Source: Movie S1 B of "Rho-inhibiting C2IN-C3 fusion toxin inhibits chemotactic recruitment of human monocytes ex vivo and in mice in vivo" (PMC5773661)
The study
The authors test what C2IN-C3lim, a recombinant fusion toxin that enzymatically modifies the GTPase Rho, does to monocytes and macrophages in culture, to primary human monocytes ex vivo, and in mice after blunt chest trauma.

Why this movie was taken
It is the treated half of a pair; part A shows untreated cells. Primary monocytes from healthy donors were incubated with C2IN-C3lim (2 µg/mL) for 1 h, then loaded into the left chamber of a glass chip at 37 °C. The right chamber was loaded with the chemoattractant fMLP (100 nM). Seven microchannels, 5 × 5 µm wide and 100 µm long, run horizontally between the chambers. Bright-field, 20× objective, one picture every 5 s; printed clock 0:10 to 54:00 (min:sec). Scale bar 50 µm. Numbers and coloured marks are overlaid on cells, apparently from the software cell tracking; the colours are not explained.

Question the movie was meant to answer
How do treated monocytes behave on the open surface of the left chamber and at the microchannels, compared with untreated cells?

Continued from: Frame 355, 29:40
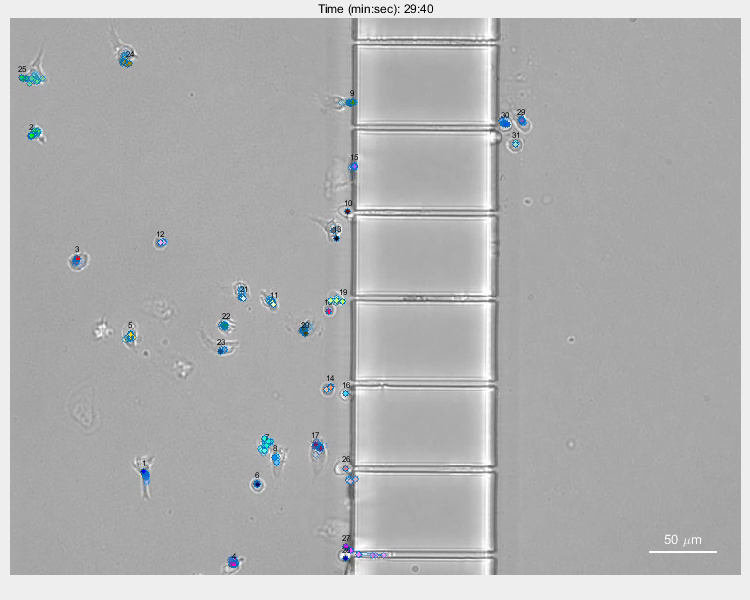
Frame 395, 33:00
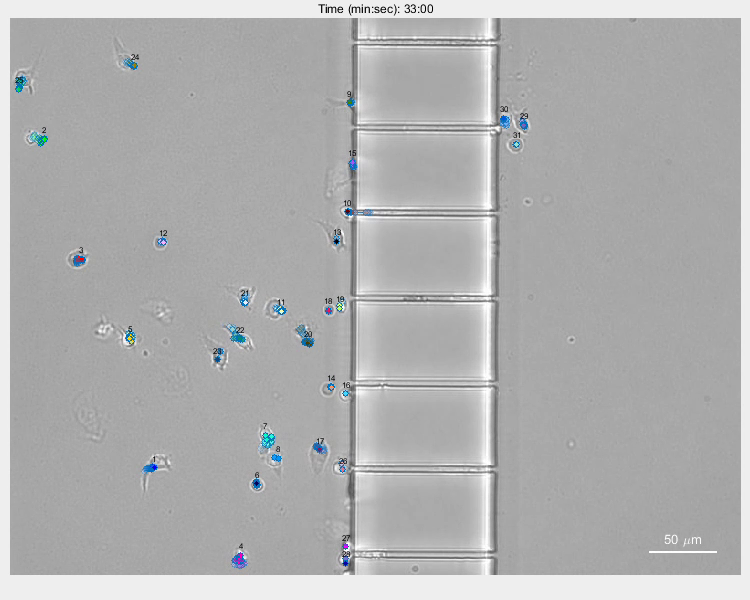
Treated monocytes keep running cycles of spreading and contraction, and neighbours are out of phase. Near 5, one flat cell that was drawn in at 29:40 thins into a broad, faint sheet by about 31:50. Another spreads and then gathers again, while a third condenses around 31:20. This points to local switching between actin protrusion and cell-wide tension rather than one shared signal, possibly with residual Rho-ROCK activity.

Cell 22 makes the largest move on the surface: it elongates and advances about 14 µm obliquely toward the channels, reversing its earlier retreat. Cell 1 bends its front toward the channels and shifts about 8 µm with its tail still attached, again suggesting slow rear release. Cell 2 also turns back, but 25 moves away and 20 shifts parallel to the wall, so fMLP guidance remains unconvincing.

In the channels the advance gives way to retreat. The squeezed monocyte beside 26 moves its rear back by nearly 10 µm, and the process beside 27 begins to shorten. Granular material also appears in the channel beside 29–31 from about 30:10 while the bulge at its exit shrinks, probably a cell drawn in from the fMLP side. Track 10 hops into its channel, but the rounded body stays at the mouth.

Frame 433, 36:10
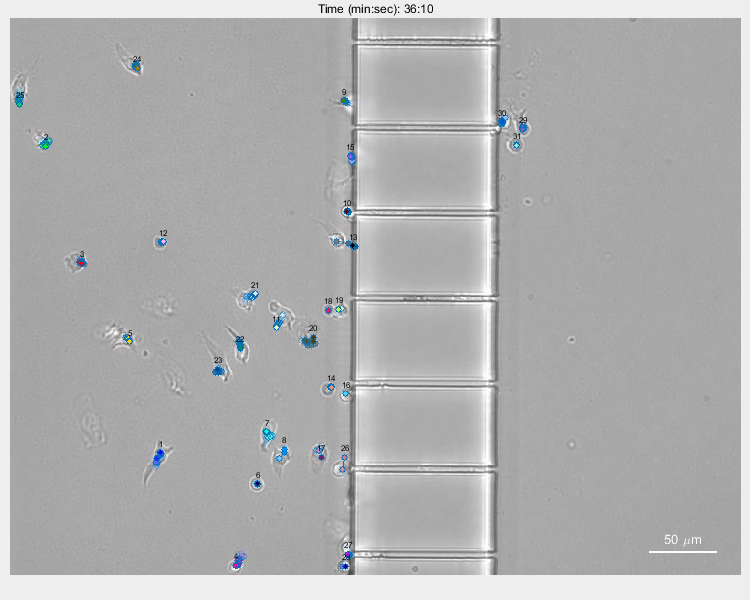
Treated monocytes can still merge rival protrusions into one front, but the rear follows late. Cell 1's fork resolves by about 34:30 into a spindle, and its body shifts roughly 10 µm, mostly parallel to the wall, with the tail still attached. Cell 23, which had mostly extended processes in place, now moves its body about 9 µm and leaves a long, thin process behind. Cell 25 likewise crawls about 12 µm along the wall direction trailing a tail. Weak Rho-ROCK contraction would explain such stretched rears.

Near 5, one broad flat cell condenses by 35:10 and then lengthens again, so tension still builds. Cell 11 stretches out too. Cell 3, rounded for most of the first half hour, now has a ragged margin, so that state was not permanent; 6, 12, 14, 16 and 18 remain compact.

Inside the channels, the squeezed monocyte beside 26 slides back another 10–15 µm and lets go of the exit, while the one beside 19 holds still with its front there. The process beside 27 shortens by roughly 10 µm. Track 10 returns from the channel to the rounded body, which never left the mouth. Track 13 hops to the wall ahead of its body.

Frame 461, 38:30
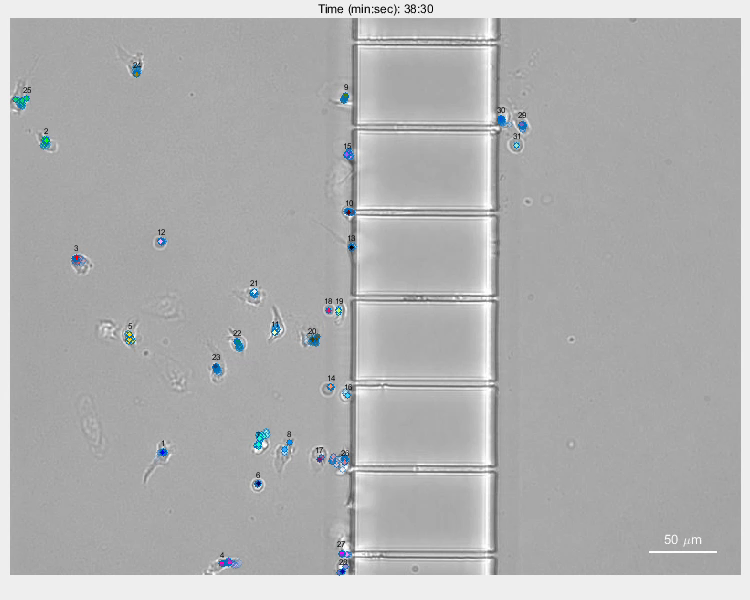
Rear retraction catches up in several treated monocytes, so their delayed tails are not permanently anchored. Cell 13's body, off the wall at 36:10, crosses about 11 µm to reach it by about 37:50, leaving a thin fibre behind. The material its track marked at the wall may therefore have been its leading edge, not just a tracking jump. It arrives between channel mouths, so this is not entry.

Cell 11 pulls its broad loop of membrane into a narrow body by about 37:20, and 23 takes in most of its long process by 38:30. Cell 22 also shortens, and the bright neighbour of 5 draws apart and rounds. Residual Rho-ROCK tension could do this, as could adhesion loss with membrane tension. Cell 1 withdraws its front projections yet keeps its tail, so release remains uneven.

Cell 4 stretches away from the channels and 24 creeps along the wall direction, so guidance remains unconvincing. Withdrawal dominates at the channels too: cell 26 takes its short process out of its mouth at about 36:30 and spreads toward 17 instead, the squeezed monocyte ahead of it slides back another 5 µm or so, and the process beside 27 is nearly out. Cell 10's rounded body stays on its mouth.

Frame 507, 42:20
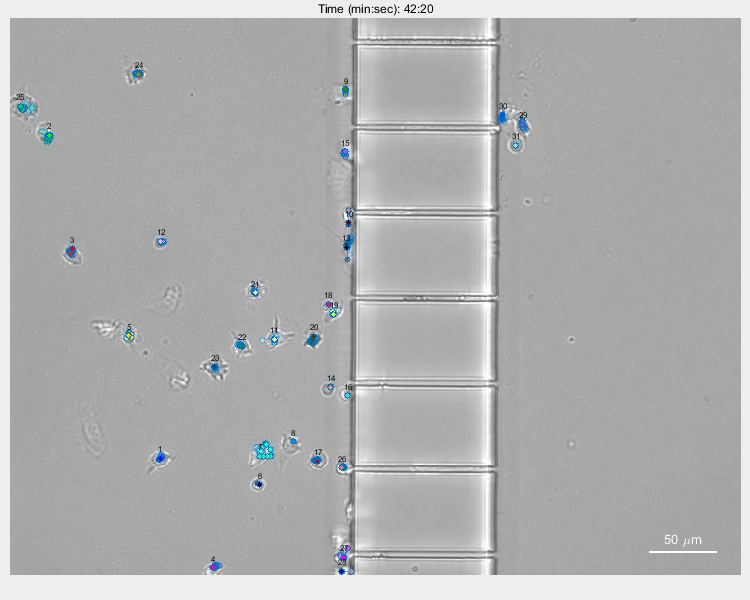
Stretched treated monocytes are being drawn back in, but several then sprout in many directions, so retraction does not lead into one stable front. Cell 1's long tail shortens steadily while its body slides about 5 µm toward that tail, so part of the rear stays anchored. Cell 24 loses its tail by about 40:30 and 8 gathers into a ragged body. Residual Rho-ROCK tension could drive this, as could adhesion loss with membrane tension.

Cell 23 instead rings itself with short projections and 11 turns from a spindle into a branched cell, both almost without travel. Weak Rho signalling probably leaves rival actin fronts unresolved, though normal probing could look similar. Cell 4 shortens and ends further from the channels, and 3 shifts about 7 µm, mostly along the wall direction.

At the channels, the process beside 27 is gone by about 39:30. The squeezed monocyte beside 26 stops sliding back, its rear some 40 µm from the entry, and turns toward fMLP again at about 40:30; the edge beside 29–31 turns within about a minute of it. Such common timing suggests that fluid pressure between the chambers moves these cells at least in part. Cell 10 slides off its mouth along the wall after about 41:00, and 26 rounds at its own.

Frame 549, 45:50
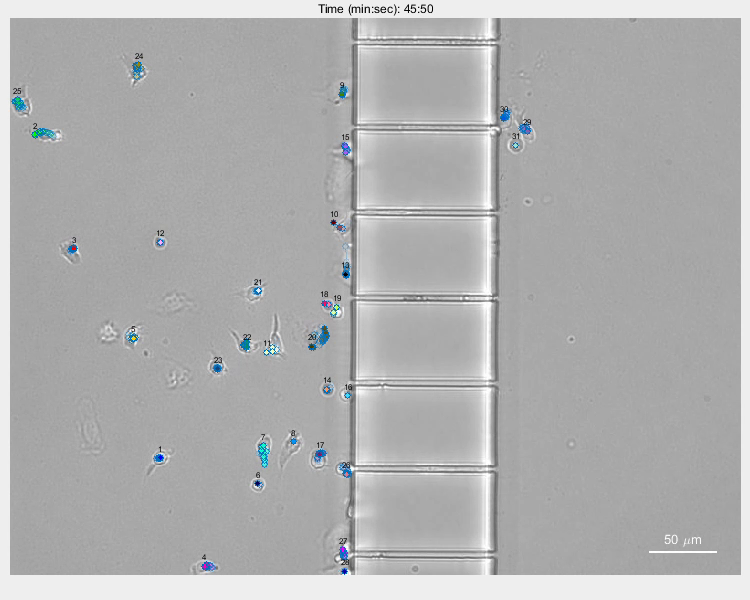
Several treated monocytes now resolve competing protrusions into one axis, so the multi-sided sprouting at 42:20 was temporary. Cell 11 loses its side branches by about 43:30 and gathers its body opposite a single remaining process, shifting about 8 µm parallel to the wall. Cell 7 narrows into a spindle and 8 lengthens into a tapered shape, both with little travel. Residual Rho-ROCK tension could suppress the losing fronts, although competition between Rac-driven fronts for actin and membrane could do so too. Cell 23 instead retracts its ring of projections and rounds up.

Cell 13 makes the largest move, sliding about 20 µm along the channel wall, and stops short of the next mouth. Cell 10 backs a few micrometres further from its mouth but stays joined to it by a thin strand, again suggesting late release. Cell 2 stretches away from the channels, and 26 flattens at its mouth without visible entry. Cell 1's tail lengthens again, so its retraction did not last.

The squeezed monocytes inside the channels move toward fMLP once more, by roughly 5 µm beside 26 and 3 µm beside 19. The latter keeps its front at the exit, so confinement slows rather than abolishes movement.

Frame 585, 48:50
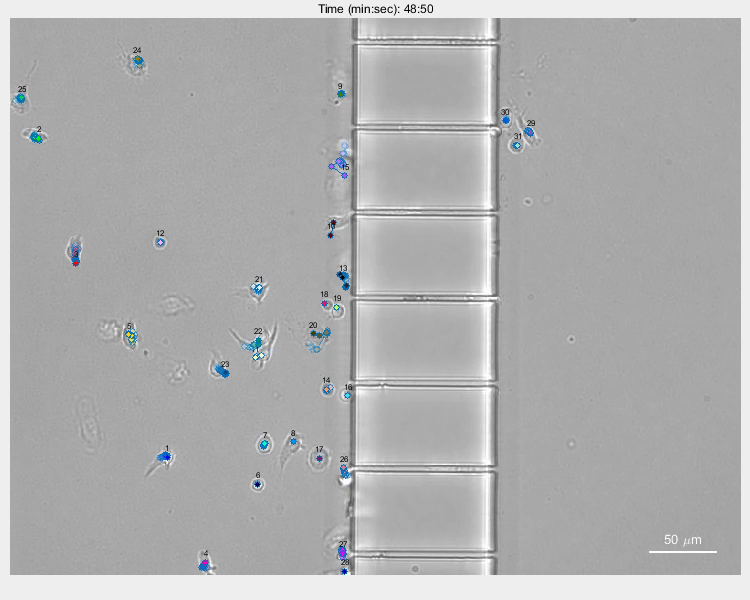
Treated monocytes again move bodies over short distances, this time with two meeting: 22 advances about 8 µm toward the channels while 11 shifts a similar distance away from them, until their bodies touch or overlap by 48:50. Opposite headings in neighbours fit wandering or an encounter better than a shared fMLP response.

Cell 23, rounded at 45:50, moves its body about 6 µm obliquely toward the channels and leaves a thin sheet behind. Cell 1 also creeps forward, but its tail persists; weak Rho-ROCK contraction would explain both lagging rears. Cell 24 stretches and shifts along the wall direction, then clears its tail by 48:50, so release is still possible.

Cell 7 gives up its elongated shape and rounds, whereas 20 thins into a ragged sheet and 17 flattens almost evenly around its centre, probably through Rac-driven spreading without a dominant front.

The squeezed monocyte beside 19 begins to put a small, thin-edged protrusion out of its exit into the fMLP chamber, while its rear gains about 3 µm; the one beside 26 moves its rear up by roughly 5–10 µm. Cell 26's bright body settles beside its mouth, and 10 backs off its own, still joined by a strand.

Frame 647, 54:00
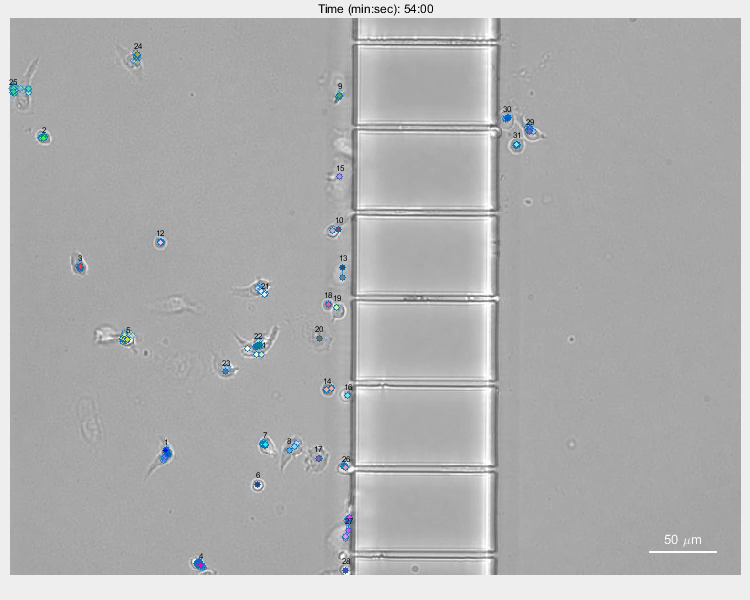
The treated monocytes end the recording still protruding and contracting, but no tracked cell has passed from the surface through a channel. The nearest to passing is the squeezed, unnumbered monocyte beside 19: by 54:00 it has a small rounded bulge out of the exit, yet most of its 20 µm body is still inside, more than half an hour after its front got there. The one beside 26 moves toward fMLP again, its rear gaining some 10–15 µm, and also remains inside.

On the surface, cell 3 makes the clearest move, gathering its stretched body at one end by about 50:30, a shift of roughly 10 µm parallel to the wall. Cell 10 rounds up about 10 µm from its mouth, a fine strand still leading to it. Cell 26 settles on its mouth by 51:30 without a visible advance, and the cell at 27 extends along the wall instead.

Cells 11 and 22 stay in contact, 1 and 8 keep their tails, and 24 grows a new one. Cell 20 and the flat cell near 23 thin into faint sheets, while 5's neighbour condenses. Rac-driven spreading with residual but poorly organized Rho-ROCK contraction would fit. Cells 6, 12, 14, 16 and 18 remain compact. Attributing the stalled passage to the toxin requires the untreated movie; donor variation or channel pressure could also contribute.

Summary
In untreated leukocytes, Rac- and Cdc42-driven actin pushes the front, while Rho, ROCK and myosin II contract and release the rear. These treated monocytes kept protruding from 2:30 to 54:00. Fronts formed and dissolved within minutes: cell 1 was branched at 15:30, a spindle at 19:30 and turned by 23:40. Rears often lagged (1, 24, 25) but could clear, as in 11 near 25:10 and 23 by 38:30. Weakened Rho-ROCK contraction could explain this, although Rho activity was not measured. Two steps (5:30–5:40, 12:10–12:20) are probably recording pauses.

On the surface, cells 1, 13, 21 and 22 ended roughly 60–75 µm from their starts, a net pace just above 1 µm/min, about 40–60 µm of it toward the channels. Others went the opposite way (4, 25) or stayed compact (6, 12, 14, 16, 18). Unnumbered monocytes were already squeezed into channels. Those beside 19 and 26 moved toward fMLP at about 5 µm/min until about 12:00, then slowed; the first reached the exit near 17:30 and only bulged from it by 54:00, and the second slid back about 30 µm from about 30:00 to 40:30 before turning. The process beside 27 withdrew completely by 39:30.

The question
On the open surface, treated monocytes behave heterogeneously: some crawl slowly with frequent turns and late tails (8:00, 19:30, 36:10), while others barely move. At the microchannels they can enter part-way, probe (26) or seat themselves on a mouth and leave again (10, seated by 29:40, off after 41:00), but none completes passage in 54 min. In the paired movie, taken to be the untreated part A, about ten cells in all seven channels cross and leave within about 39 min, at roughly 3–11 µm/min, and surface cells such as its 6 and 10 cover about 95–145 µm in 20 min, also with turns. So the clearest difference is failure to complete confined passage, with slower surface travel; this is one pair of recordings. It agrees with other work in which Rho-ROCK inhibition left monocyte chemotaxis intact on flat surfaces, lengthened tails, and trapped cells in dense collagen (PMC4848558). Cells 29–31 were beyond the channels from 0:10, so they show no passage during filming.

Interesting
1. Compact cells 6, 12, 14, 16 and 18 stay nearly still beside active neighbours. They may differ in toxin uptake, monocyte subset or viability. The split is clear, the cause unknown. Test by staining for ADP-ribosylated Rho, CD14/CD16 and a viability dye after imaging.

2. Flat cells near 5 repeatedly condense and re-spread out of phase (17:30, 23:40, 29:40, 35:10). Some contractile machinery may persist, or adhesion and membrane tension may suffice. I am confident of the cycles, not of the mechanism or cell type. Test with a Rho activity sensor, ROCK or myosin inhibitors, and a macrophage marker.

3. Squeezed cells advance well at first, then stall at the exit or slide back. Toxin action may deepen with time, or the rear may fail to push the nucleus out; but edges in the channels beside 26 and 29–31 turn within about a minute of each other near 40:00, so pressure between the chambers may move them too. Test with beads in the channels, levelled reservoirs, a nuclear label, and longer pre-incubation.

